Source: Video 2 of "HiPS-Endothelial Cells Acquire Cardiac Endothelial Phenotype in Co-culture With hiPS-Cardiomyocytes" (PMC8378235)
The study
The authors differentiate human induced pluripotent stem cells (hiPSC) separately into cardiomyocytes (hiPS-CMs) and endothelial cells (hiPS-ECs, sorted by CD31). They culture the two types alone or together and compare them, mainly by single-cell RNA sequencing after 48 h, to study how each affects the other.

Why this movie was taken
It is part of the basic description of the co-culture. Both cell types were plated together in BPEL medium with 50 ng/ml VEGF. The movie is a single greyscale light-microscope view with no fluorescent marker, so no colour or label identifies the cell types. The file has no descriptive caption; it was matched by file number and by the text. Which hiPSC line (HEL24.3 or HEL47.2), the time after plating, the frame interval and the scale are not stated; no clock or scale bar is visible. Many frames in the file are duplicates.

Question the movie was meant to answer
How are the cells arranged in the co-culture, and what movement, if any, do they show?

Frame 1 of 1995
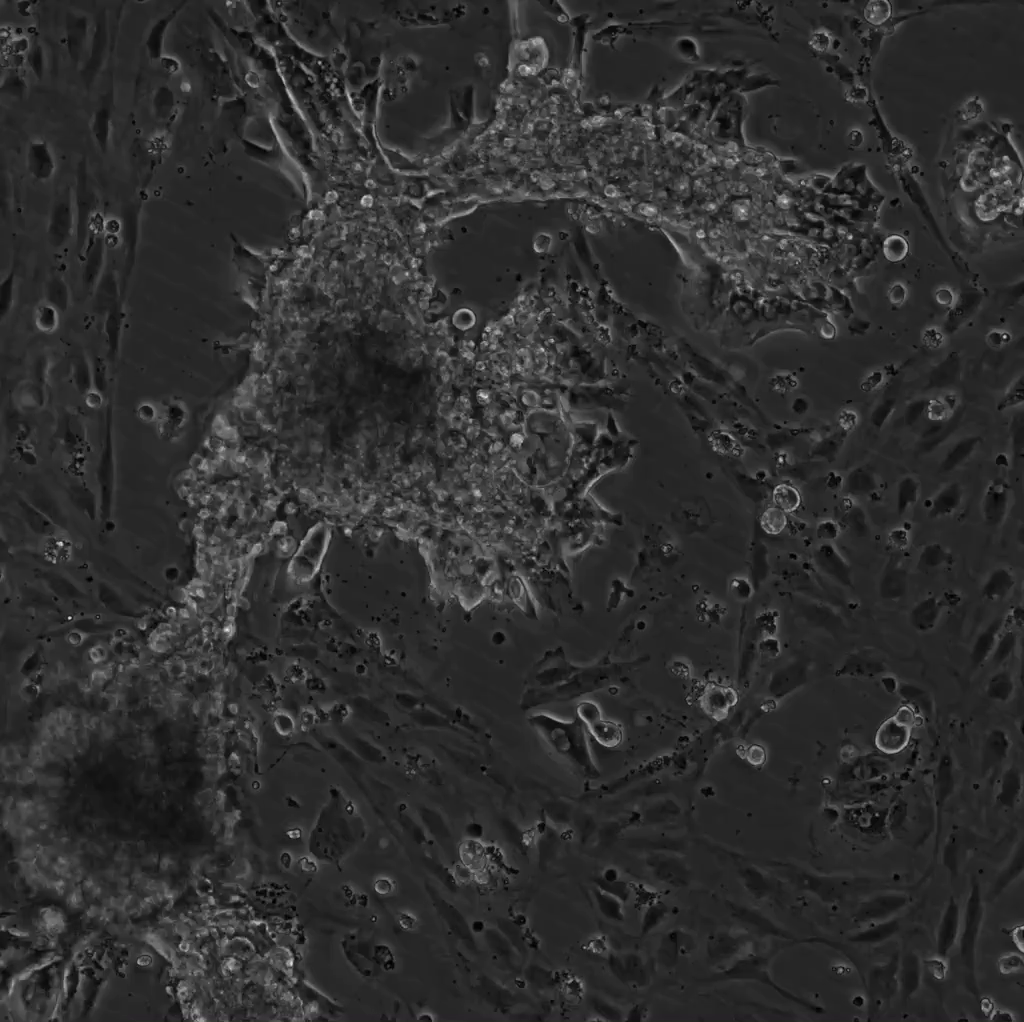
The co-culture has sorted into two arrangements: dense, multilayered cell clusters joined by thick cords, and a sparse layer of flat, elongated cells on the dish between them. The clusters are probably mostly hiPS-CMs, which tend to adhere tightly to one another through cadherin junctions, and the flat cells are probably largely hiPS-ECs. Without a marker, shape alone cannot assign them, and stromal-like cells could look the same.

In other cultures, hiPS-CMs depolarise spontaneously, pass the excitation on through gap junctions, and release calcium that drives their sarcomeres to shorten. VEGF supports endothelial survival and migration, while the two cell types exchange paracrine and contact signals. The movie can test whether these clusters beat, whether linked clusters beat together, and whether the flat cells pull actively or are merely tugged.

At this moment the two largest clusters are thick enough to darken at their centres, and a narrow cellular bridge connects them. Smooth concave edges and taut processes running to the substrate suggest the tissue is under tension, probably from compaction by actomyosin. Rounded cells and granular remnants lie scattered around, probably cells that died or never attached. One still frame cannot show beating.

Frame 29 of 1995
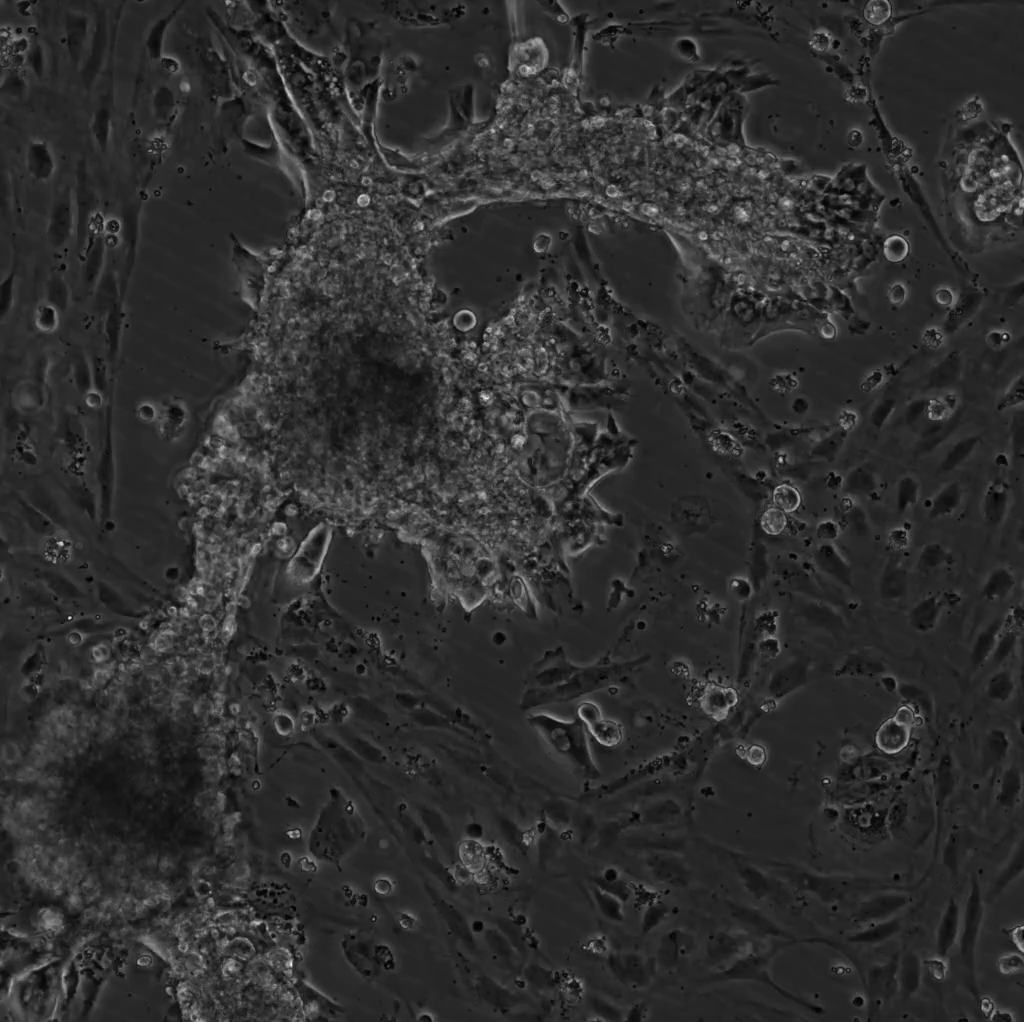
The dense tissue relaxes into a resting shape, while the flat cells around it stay put. At the start the cells on the upper neck of the central cluster lie about a quarter of a cell width from where they settle. They slip back quickly, slow down, and are still within roughly the first half of the interval. The lower margin, the bridge end and the body of the second cluster drift to rest over the same period, so both clusters take part and the stage is not moving.

A return that is fast at first and then fades to a stop is what elastic tissue does when an internal force is released. It would fit the end of a contraction in coupled cardiomyocytes: calcium is cleared, cross-bridges detach, and stretched attachments pull the tissue outward. Slow actomyosin compaction would draw the tissue inward instead, so it is a poor match. The pull that came before is not in the movie, so I would not call this a beat yet, and a small focus change in such thick tissue could add to the change in texture.

The bridge and anchoring processes stay attached, so the tissue remains mechanically continuous. The two clusters settling together hints at coupling, but one event cannot separate shared excitation from shared pulling.

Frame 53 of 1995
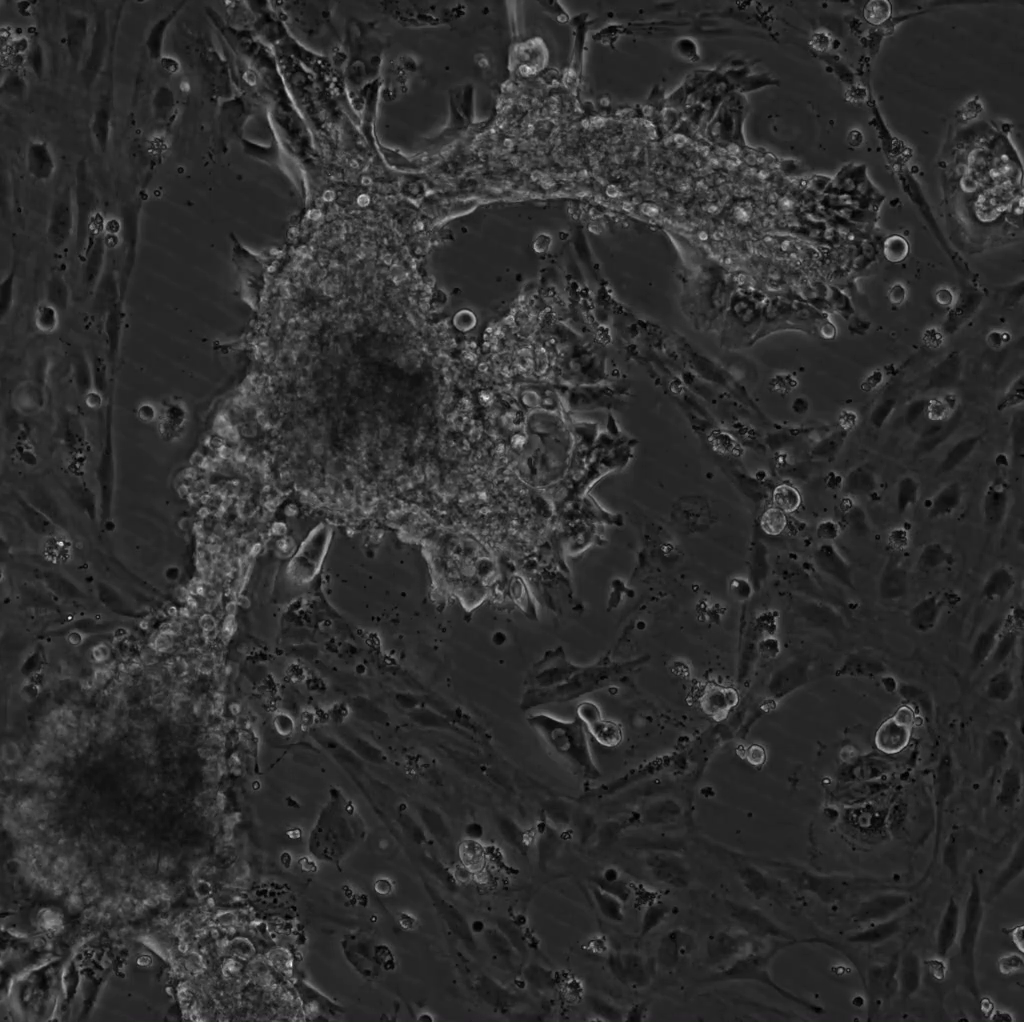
The co-culture is mechanically quiet over this interval. The large central cluster keeps its outline and dark core, and the arm arching away from it, with its ruffled tip, shows no shortening and recoil. The flat cells and the rounded cells beside the arm also hold their places, with no displacement beyond frame-to-frame flicker.

If the clusters contain beating hiPS-CMs, this could be the resting phase between contractions, when calcium has been pumped back into the sarcoplasmic reticulum and sarcomeres are relaxed. The movie does not yet show that, because the frame interval is unknown and duplicated frames may make this pause very short. A quiet stretch therefore neither rules beating out nor gives a rate. It does make continuous, fast compaction less likely as the source of the earlier small deformation. The taut bridge and anchoring processes persist without visible shortening, which fits steady tension balanced by adhesion.

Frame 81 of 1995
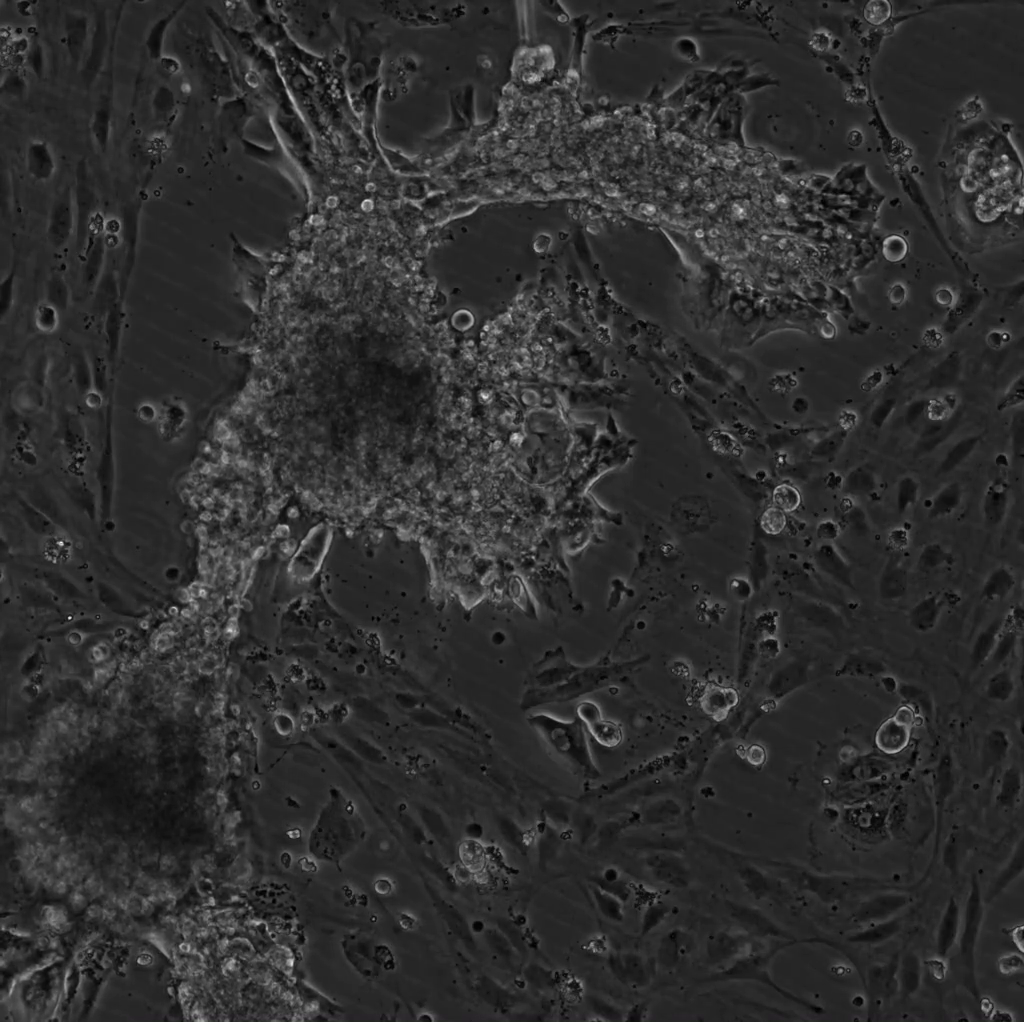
The dense tissue now makes a fast, coordinated pull, the best evidence so far for cardiomyocyte contraction. After staying still for about the first third of the interval, the upper neck of the central cluster shifts toward its thick core by roughly half a neck-cell width within about fifteen frames, then holds. Flat cells out on the dish stay put.

The arched arm contracts on its own account. The cell knob is drawn down into the arm and toward its free end, while the arm's free end moves the opposite way, toward its base. A passive strap dragged by the core would not converge on its own middle, so the arm probably contains shortening hiPS-CMs.

The second cluster joins the same pull. Its far margin, away from the bridge, moves inward toward its own body by about half a neck-cell width, only a few frames after the neck, while the bridge end shifts toward it. Tugging through the bridge should move the near side most, so this cluster probably contracts too. One pull does not prove shared excitation.

A pause followed by an abrupt shift fits sarcomeres shortening across many coupled cells better than slow actomyosin compaction. No clear recoil has appeared yet, so this is probably the contracted phase of a beat.

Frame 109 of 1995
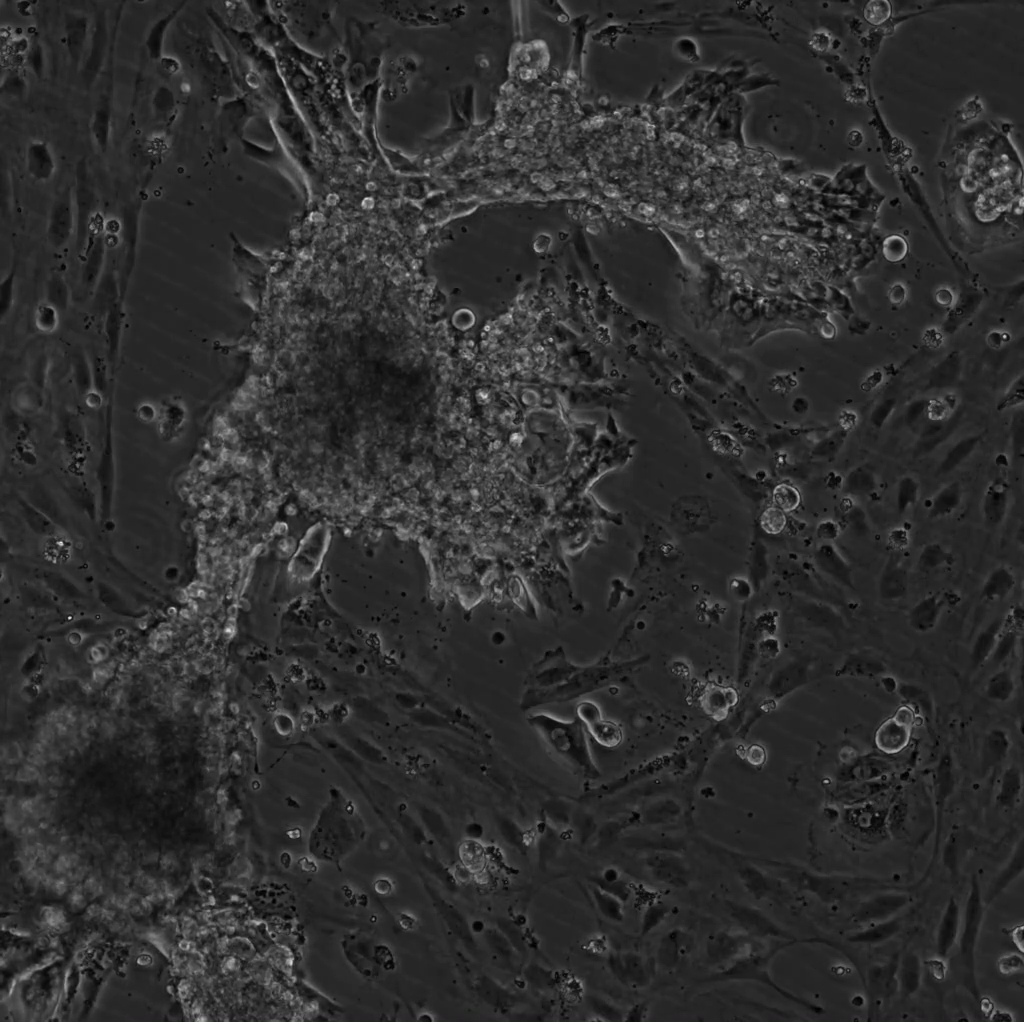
The arm's knob lets go while the rest of the tissue is still contracted, so the beat relaxes unevenly. The knob, already past its peak, slips out of the arm steadily through the interval and has lost about three-quarters of its displacement by the end. The neck cells mostly hold, giving back only a small part of their shift toward the core, and the lower margin and the body of the second cluster remain drawn in. Flat cells spread on the dish keep their places.

The recoil strengthens the case for beating hiPS-CMs over slow compaction, which would not be expected to reverse. Relaxation probably follows calcium removal by SERCA and the sodium–calcium exchanger, releasing cross-bridges while stretched contacts and anchoring processes pull the tissue back. The knob may return first because its tether is stiff and pulls it out, or because the cells beneath it stop shortening earlier; the frames cannot separate these.

The second cluster holds its displacement with the central one, so the two share this phase of the beat. Beyond the broad lobe, a pair of rounded cells lying among the flat cells also shifts by a few hundredths of a cell width while the clusters hold. One such shift is too little to interpret.

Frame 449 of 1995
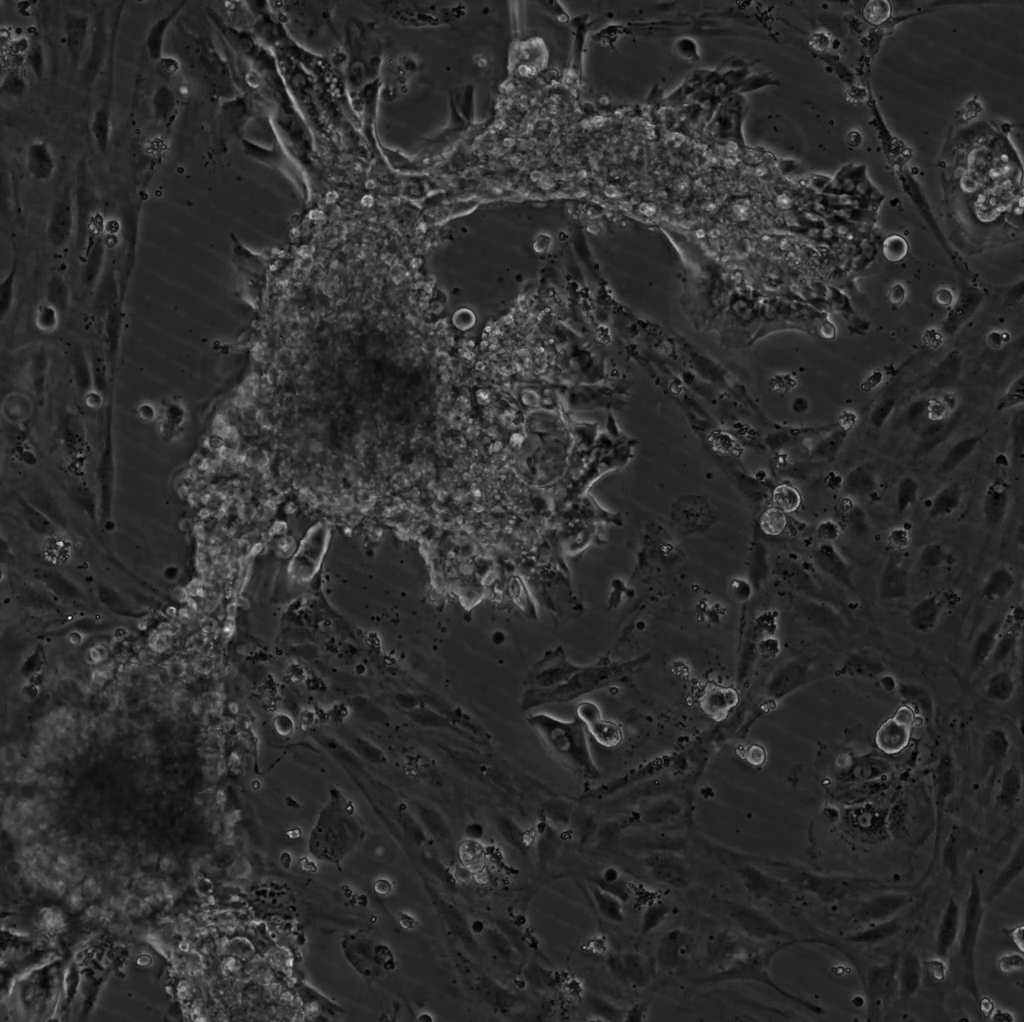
Both clusters are beating repeatedly, and the architecture survives three further beats unchanged. In the latest cycle the tissue rests, the neck cells move quickly toward the thick core by about half a cell width, then slip back more slowly; at this frame they are still more than halfway displaced, while the knob on the arm has fully returned. This repeated fast pull and slower release is strong evidence for contracting hiPS-CMs. Probably, calcium release recruits cross-bridges quickly, while calcium reuptake and elastic recoil take longer.

The second cluster shortens with every one of these beats, within a few frames of the neck. Its far margin travels about as far as the neck cells do, which passive tugging through the narrow bridge would not explain. The bridge itself becomes compressed, not stretched, so it probably contains contracting cells too. One-to-one beating fits excitation passing across the bridge, though stretch could help trigger the second cluster.

The outlines and anchoring processes show no net compaction or detachment, so the attachments withstand the cyclic load. The flat cells hold their places. The pair of rounded cells among them shifts once, near frame 241, between cluster beats and then returns, so this movement is not dragged from the clusters.

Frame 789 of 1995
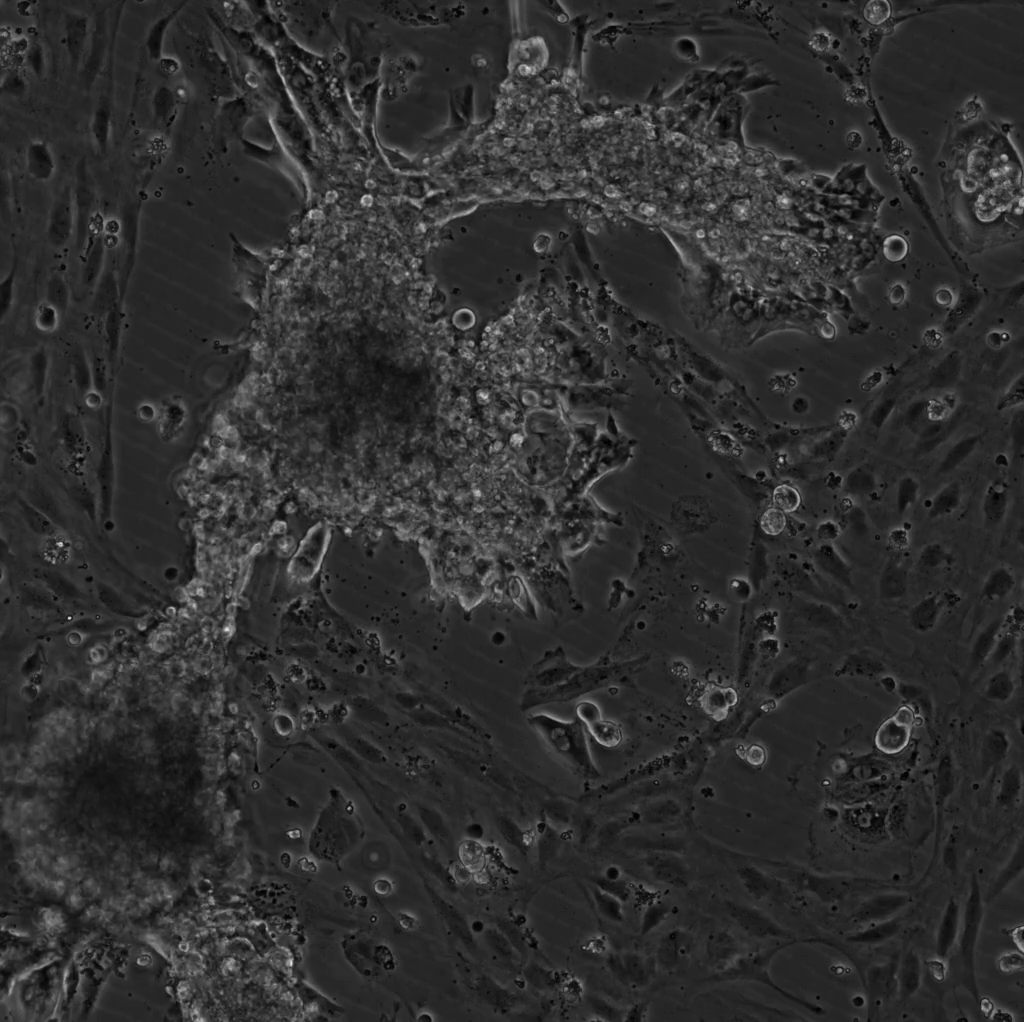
The beating is sustained without visible remodelling: after three more beats, the clusters contract in the same pattern and return to the same resting outlines. In the latest beat the rounded cells on the upper neck rest, move quickly toward the core, then slip back, and are still about halfway displaced at this frame. Return to the same resting position between beats suggests mostly elastic recoil, with no ratcheting of tissue inward.

Movement is uneven. The interior of the lower lobe travels toward the core about as far as the neck, while the free edges of the lobe barely shift and are stretched by each beat. The spread edges are probably pinned by matrix adhesions, so hiPS-CMs shorten the interior against anchored rims; fewer contractile cells at the edge would look similar.

The last pause is longer, about 137 frames between onsets instead of a little over 100, and the second cluster waits just as long. That shared delay strengthens the case for common excitation. The rounded pair among the flat cells shifts and returns twice, once within the long pause, so the movie was not simply frozen there. The pair is probably driven by a separate contractile cell beneath or beside it, while the flat cells themselves stay put.

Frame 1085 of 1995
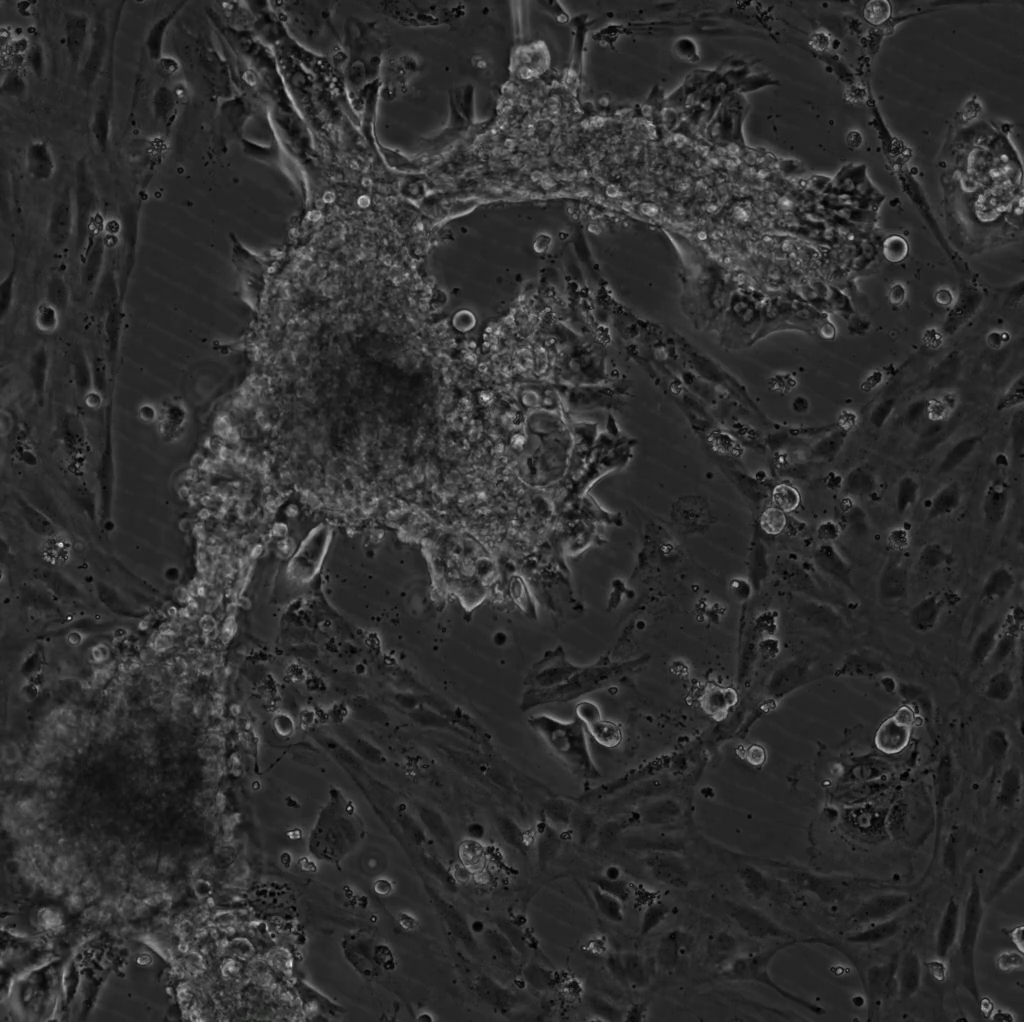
The clusters beat twice more, rest for longer than before, and are just starting another contraction. After the second of these beats the neck cells slip back and the tissue stays nearly still for about 80 frames, so the interval between onsets stretches to about 153. The displaced phase itself lasts about 70 frames, as in the other beats, so the extra time is all rest. That pattern fits a calcium transient of constant length followed by a variable diastole, until pacemaker-like hiPS-CMs probably trigger the next beat. A single dropped beat from a steady pacemaker should roughly double the interval, which this does not.

The second cluster shares the long pause, and both clusters had contracted together in the two beats before it. At the last moment the neck and the knob on the arched arm shift again, the onset of the next contraction.

The lower margin shows round and oval cell outlines clearly while the tissue rests, probably because relaxation lets the stacked cells spread back toward the pinned tips.

The rounded pair among the flat cells shifts and recovers once between the clusters' onsets and then shifts again in the middle of the long rest. The movie is therefore running through the pause, and the pair keeps its own time. The flat cells hold still.

